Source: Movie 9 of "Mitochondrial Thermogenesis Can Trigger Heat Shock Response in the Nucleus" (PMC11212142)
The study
The authors treat cultured mammalian cells with protonophores such as FCCP, which carry protons into the mitochondrial matrix and uncouple respiration. They ask whether heat made in mitochondria affects other parts of the cell, using heat shock factor 1 (HSF1), a heat-sensitive nuclear factor, as the reporter.

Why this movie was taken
It is the wide view of live imaging done in one of several cell lines. Human U2OS cells stably express HSF1-EGFP (green, shows where HSF1 is). Single panel, one channel. The legend gives normal growth medium for 0-30 min, then FCCP-containing medium for 30-67 min; the FCCP dose is not given for this movie (100 µM elsewhere in the paper). The printed zero-based clock runs from 0 to about 61 min in the usable frames, 20 ms exposure. Scale bar 100 µm.

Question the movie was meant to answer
Does the distribution of HSF1-EGFP differ between normal medium and FCCP medium in U2OS cells, and if so, when, how and in how many cells?

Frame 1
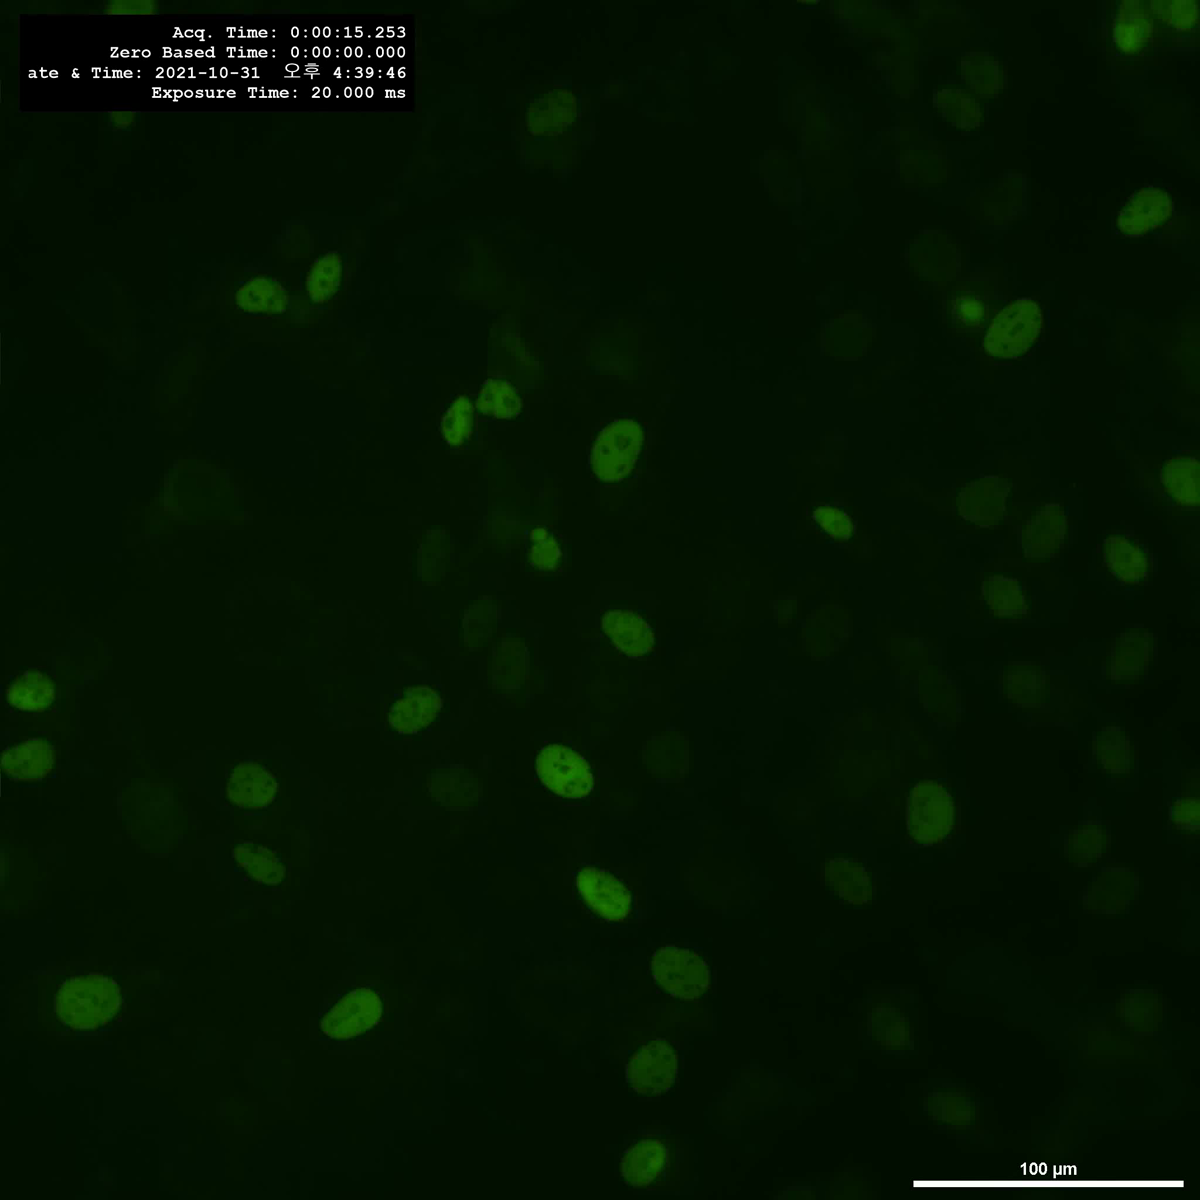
These U2OS cells carry HSF1-EGFP, a tagged copy of the transcription factor that senses protein-damaging stress. In other work, unstressed HSF1 is mostly monomeric and held in check by chaperones. Heat or misfolded protein frees it to trimerise, bind heat-shock genes and, in human cells, gather into nuclear stress bodies on satellite III repeats. The experiment asks whether FCCP, which lets protons leak into the mitochondrial matrix and uncouples respiration, triggers that redistribution. Foci alone would not prove mitochondrial heating, since FCCP also lowers ATP and can acidify the cytosol.

At time zero, in normal medium, the cells look unstressed by this readout. HSF1-EGFP is already concentrated in the nucleus, with little in the cytoplasm, so the informative change would be clustering within the nucleus rather than import. It spreads fairly evenly through the nucleoplasm and leaves dark holes, probably nucleoli, which exclude it. I see no clear bright foci in the well-resolved nuclei, though very small ones could be missed in this wide view. Nuclei differ severalfold in brightness, probably from uneven transgene expression, so each cell is best compared with itself. A few compact or lobed bright bodies are probably rounded or dying cells and make poor baselines.

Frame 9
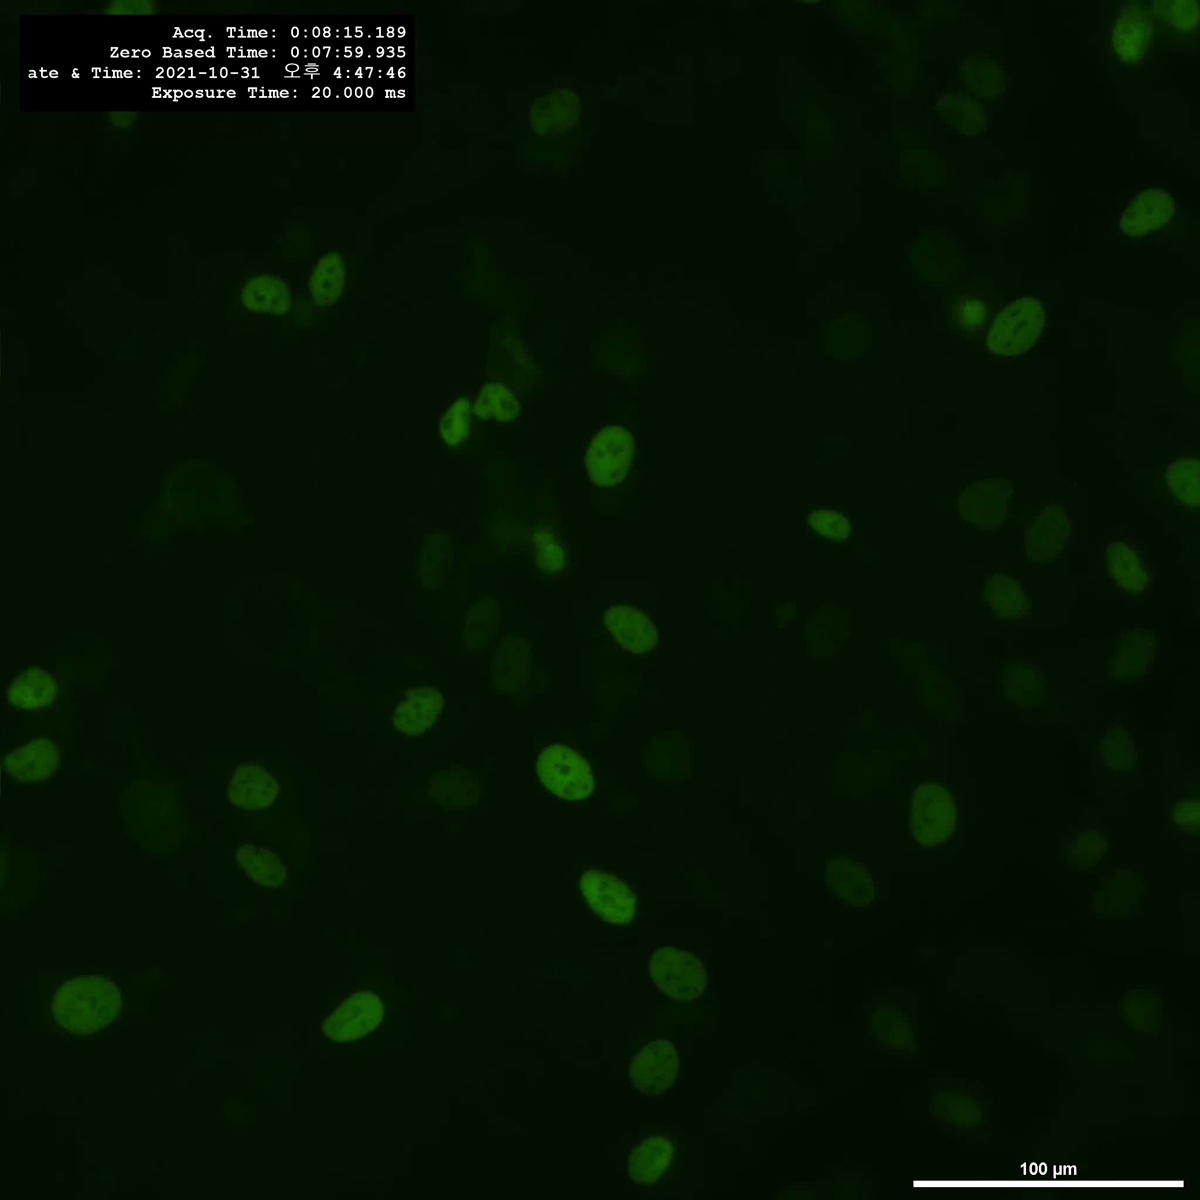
Over the first eight minutes in normal medium, HSF1 stays in its resting pattern. The protein remains spread through the nucleoplasm and excluded from the probable nucleoli, with no bright foci and no visible shift into or out of the cytoplasm. Neither the medium nor repeated illumination has therefore triggered visible clustering so far. Each nucleus also keeps about the same brightness, so bleaching has been slight and later frames can be compared with these.

The cells are still active. Several nuclei shift by a few micrometres or turn slightly, and neighbours do not all move the same way, which probably reflects crawling and cytoskeletal pulling on the nucleus. The dark holes change a little in outline as nuclei turn or shift in focus, so that alone should not be read as an HSF1 response. The lobed bright cell loses its side lobe by about three minutes, then becomes longer and more blurred. This fits blebbing in a rounded or dying cell, though movement out of focus could contribute.

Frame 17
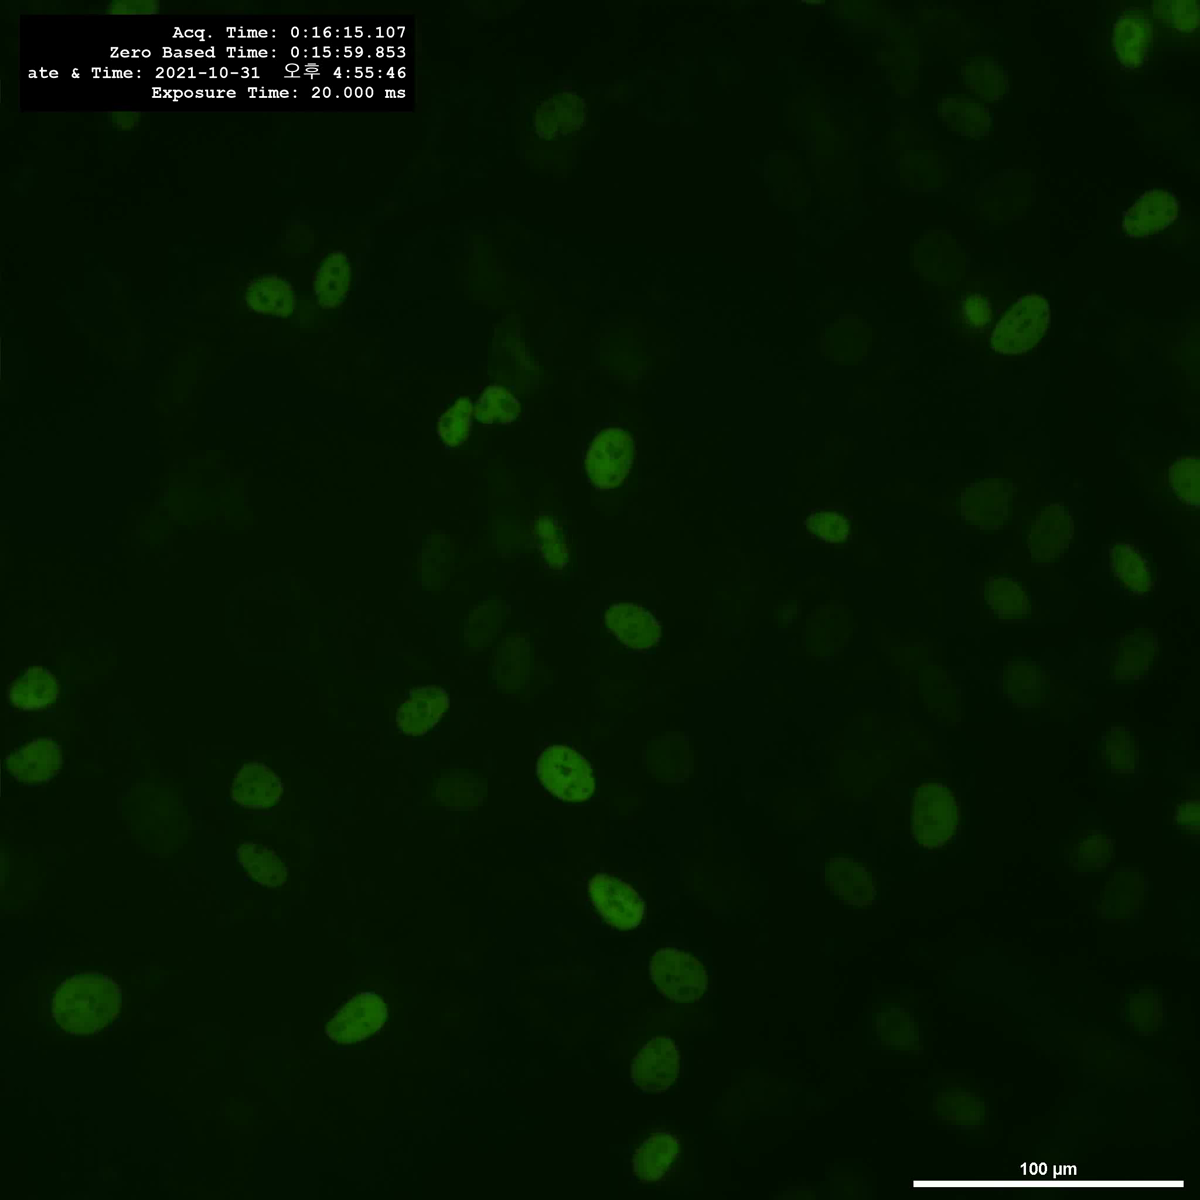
HSF1 stays in its resting state through a second eight minutes in normal medium. In every well-resolved nucleus the protein still fills the nucleoplasm and is excluded from the probable nucleoli, with no bright foci and no visible shift to the cytoplasm. Nuclear brightness hardly changes, so neither gross loss of the reporter nor strong bleaching is evident. Sixteen minutes without clustering make this a useful baseline, because each nucleus can serve as its own control once FCCP arrives.

Many nuclei share a shift of about a micrometre, which is probably stage drift. One bright nucleus near the centre of the group moves roughly 3 µm, more than its neighbours, so its cell is probably crawling or pulling on it.

The lobed cell keeps changing shape from minute to minute, alternating between compact, lobed and elongated forms while nearby nuclei stay sharp. This favours active blebbing over the focus change considered earlier. It is probably driven by actomyosin contraction, but whether the cell is dying remains unclear.

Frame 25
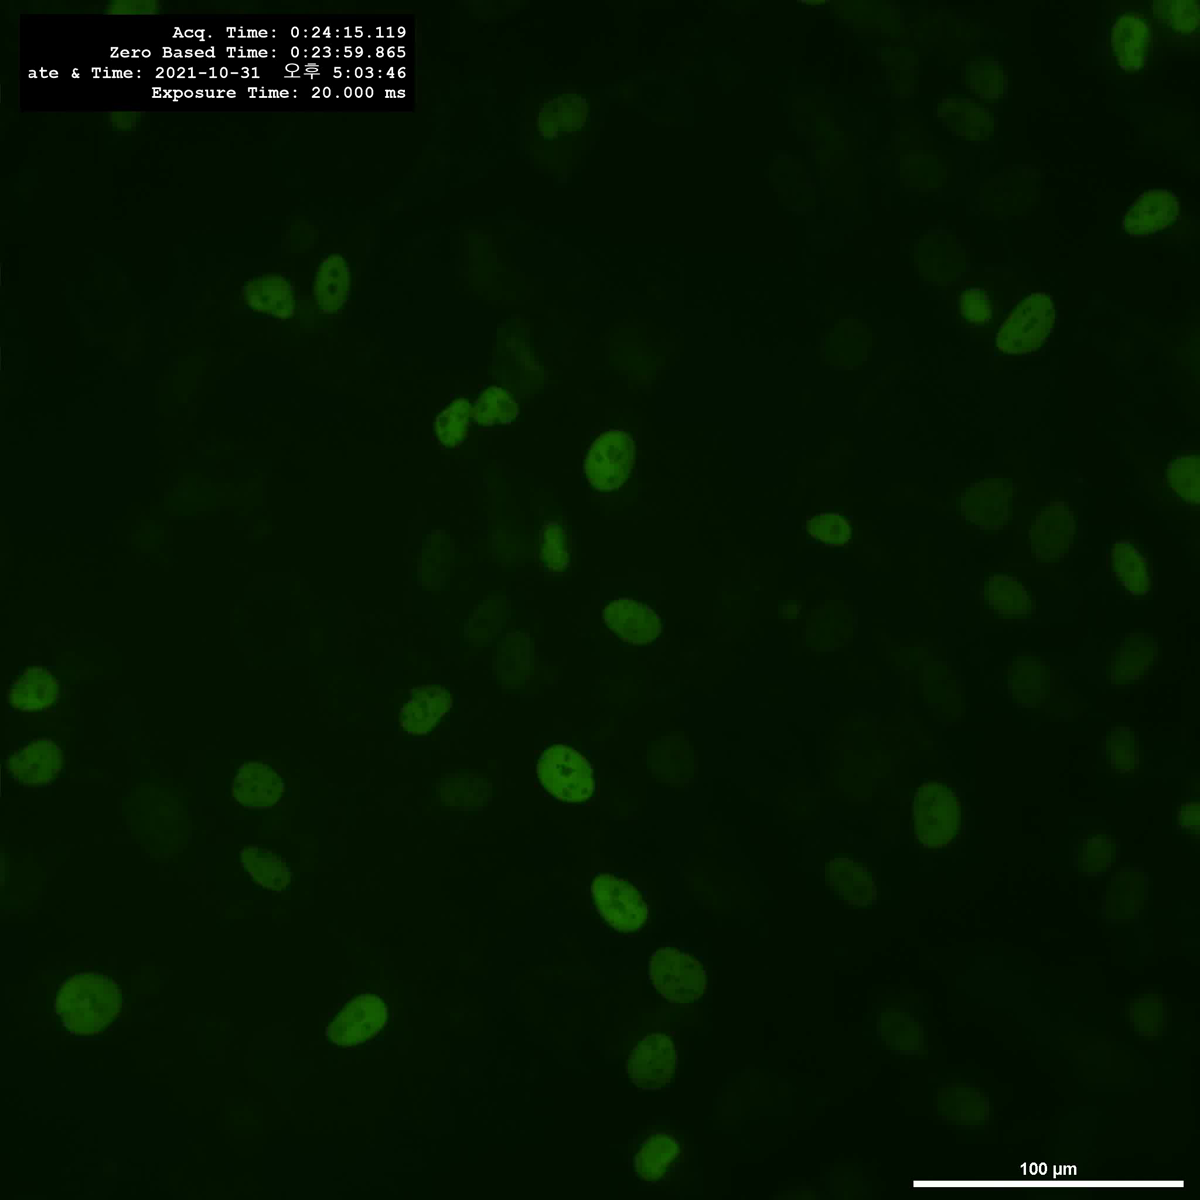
HSF1 is still at rest after 24 minutes in normal medium. In the well-resolved nuclei it remains diffuse through the nucleoplasm and excluded from the probable nucleoli, with no bright foci, no visible loss to the cytoplasm and little change in brightness. The baseline is therefore stable up to about six minutes before the scheduled switch to FCCP, so clustering after the switch would be hard to blame on slow drift or accumulated light stress, though the medium exchange itself could still disturb the cells.

Nuclei move only about 1-2 µm, and not all in the same direction, so slow crawling or cytoskeletal pulling probably adds to any stage drift. The compact bright body beside a large oval nucleus on the upper right is opening into an ordinary nucleus: its outline grows from about 100 to 120 µm² while its peak signal falls and a sharper oval edge appears. A rounded cell settling and spreading would do this, so it is probably not dying.

The lobed cell shortens and straightens, but its two lobes never separate. That argues against a division in progress and still fits blebbing. It keeps its bright HSF1-EGFP signal, so its membrane has probably not ruptured, but its fate is unclear.

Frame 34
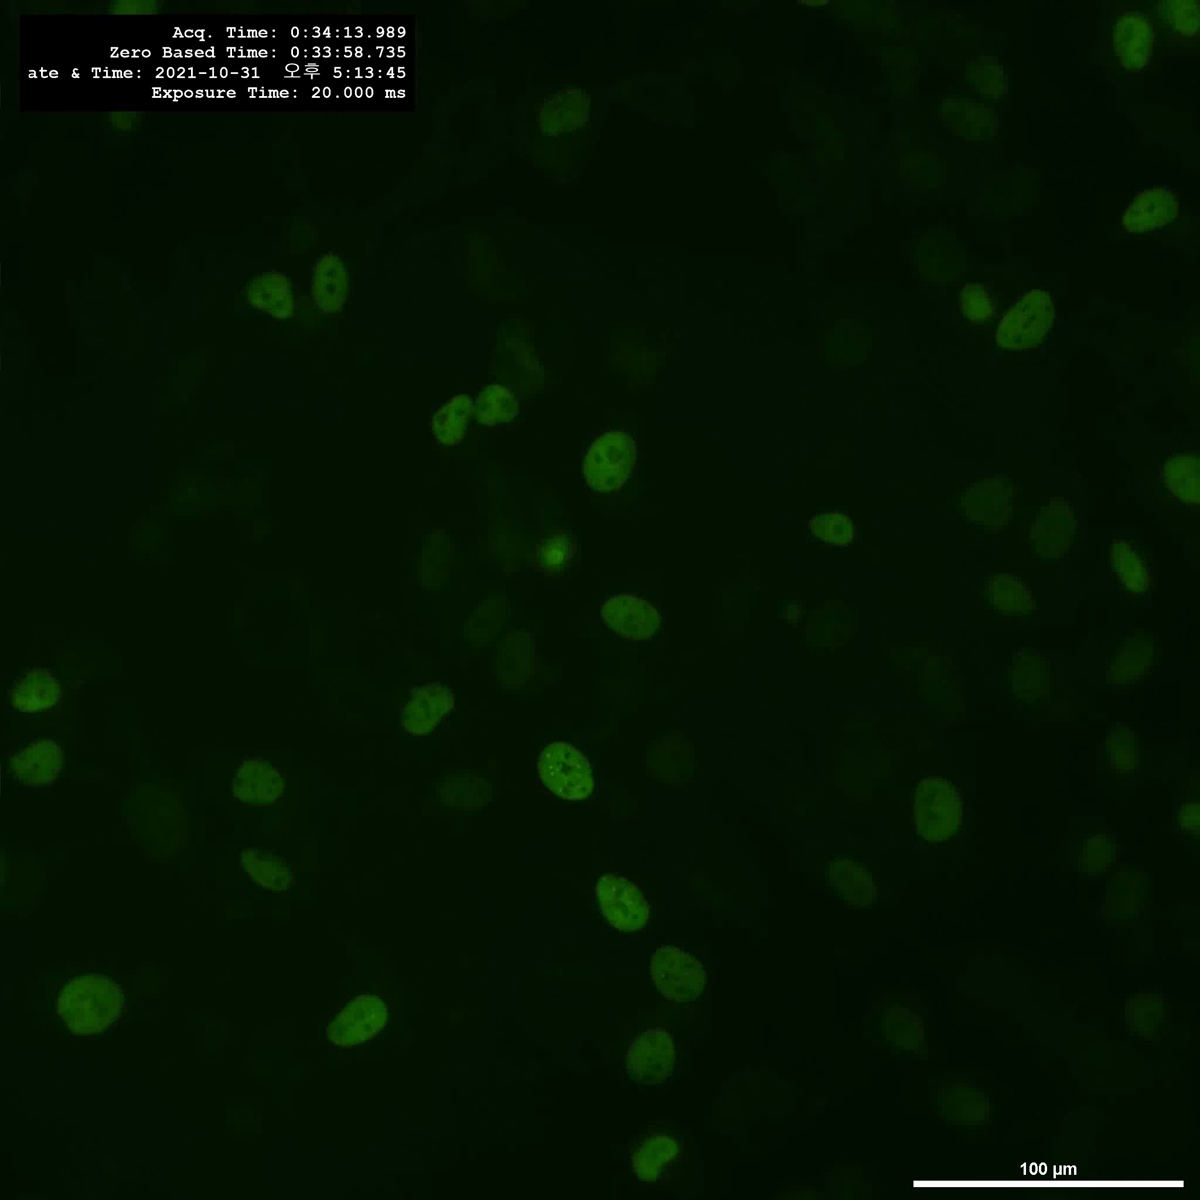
HSF1 has begun to cluster in at least one nucleus, about four minutes after the scheduled switch to FCCP. The bright nucleus below the centre of the group was smooth through 31 minutes and has several small bright foci at 34 minutes; the next nucleus below it shows fainter points. The foci lie in the nucleoplasm, outside the probable nucleoli. Overall nuclear brightness hardly changes, so existing HSF1 is probably regrouping, perhaps as trimers at satellite III repeats forming early stress bodies. Most other resolved nuclei remain diffuse, though foci would be harder to detect in dim ones.

The timing fits a response to FCCP, but heat, falling ATP, cytosolic acidification or the medium exchange itself could each contribute.

The blebbing cell rounds up into a compact bright core with a hazy rim. Its shortening began before 30 minutes, so FCCP cannot have started it. Condensation in a dying cell is possible, and its core should not be counted as a stress focus.

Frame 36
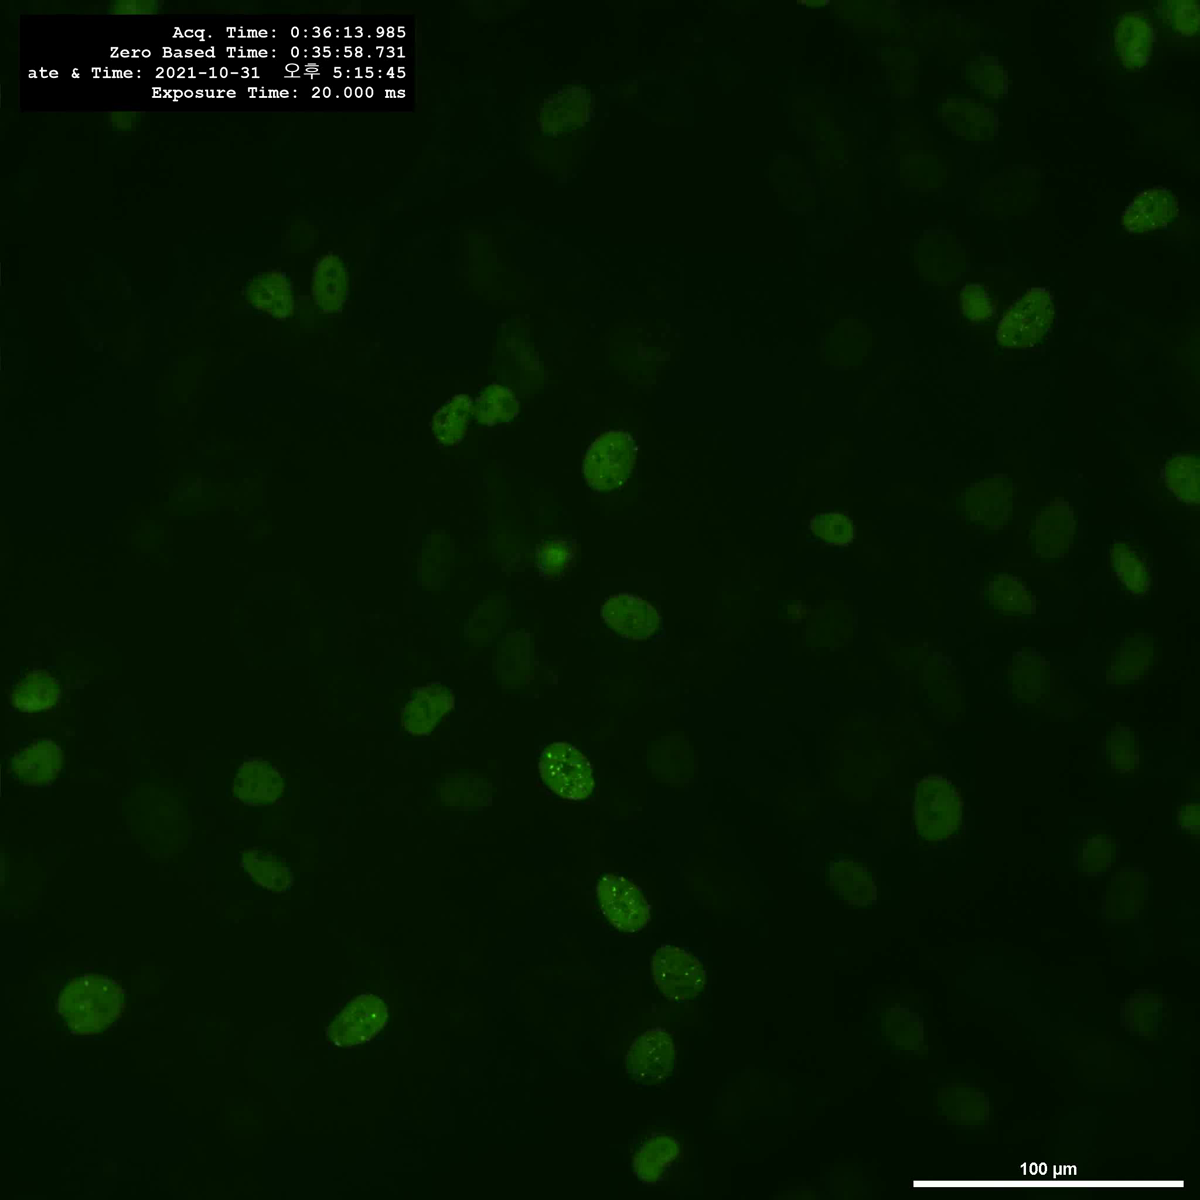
HSF1 clustering is now spreading through the population and strengthening within each responding nucleus. The first responder goes from several foci to more than ten brighter ones. The nuclei below it gain clear foci by 35 minutes, and by 36 minutes about nine nuclei have them, including two distant ones that were smooth a minute earlier. Each cell thus seems to switch within one or two minutes, with onset staggered by about two minutes, probably through uneven FCCP arrival or different activation thresholds.

Two fairly dim nuclei form distinct foci while some brighter ones stay mostly diffuse, so reporter level alone does not set the response. HSF1 also remains nuclear, and foci appear without an obvious gain in total signal, which supports regrouping of existing protein. The many small foci could be early clusters at several chromatin sites, not only satellite III; without a DNA marker this is a guess. The spread of the response fits FCCP, but does not separate heat from ATP loss, acidification or medium exchange.

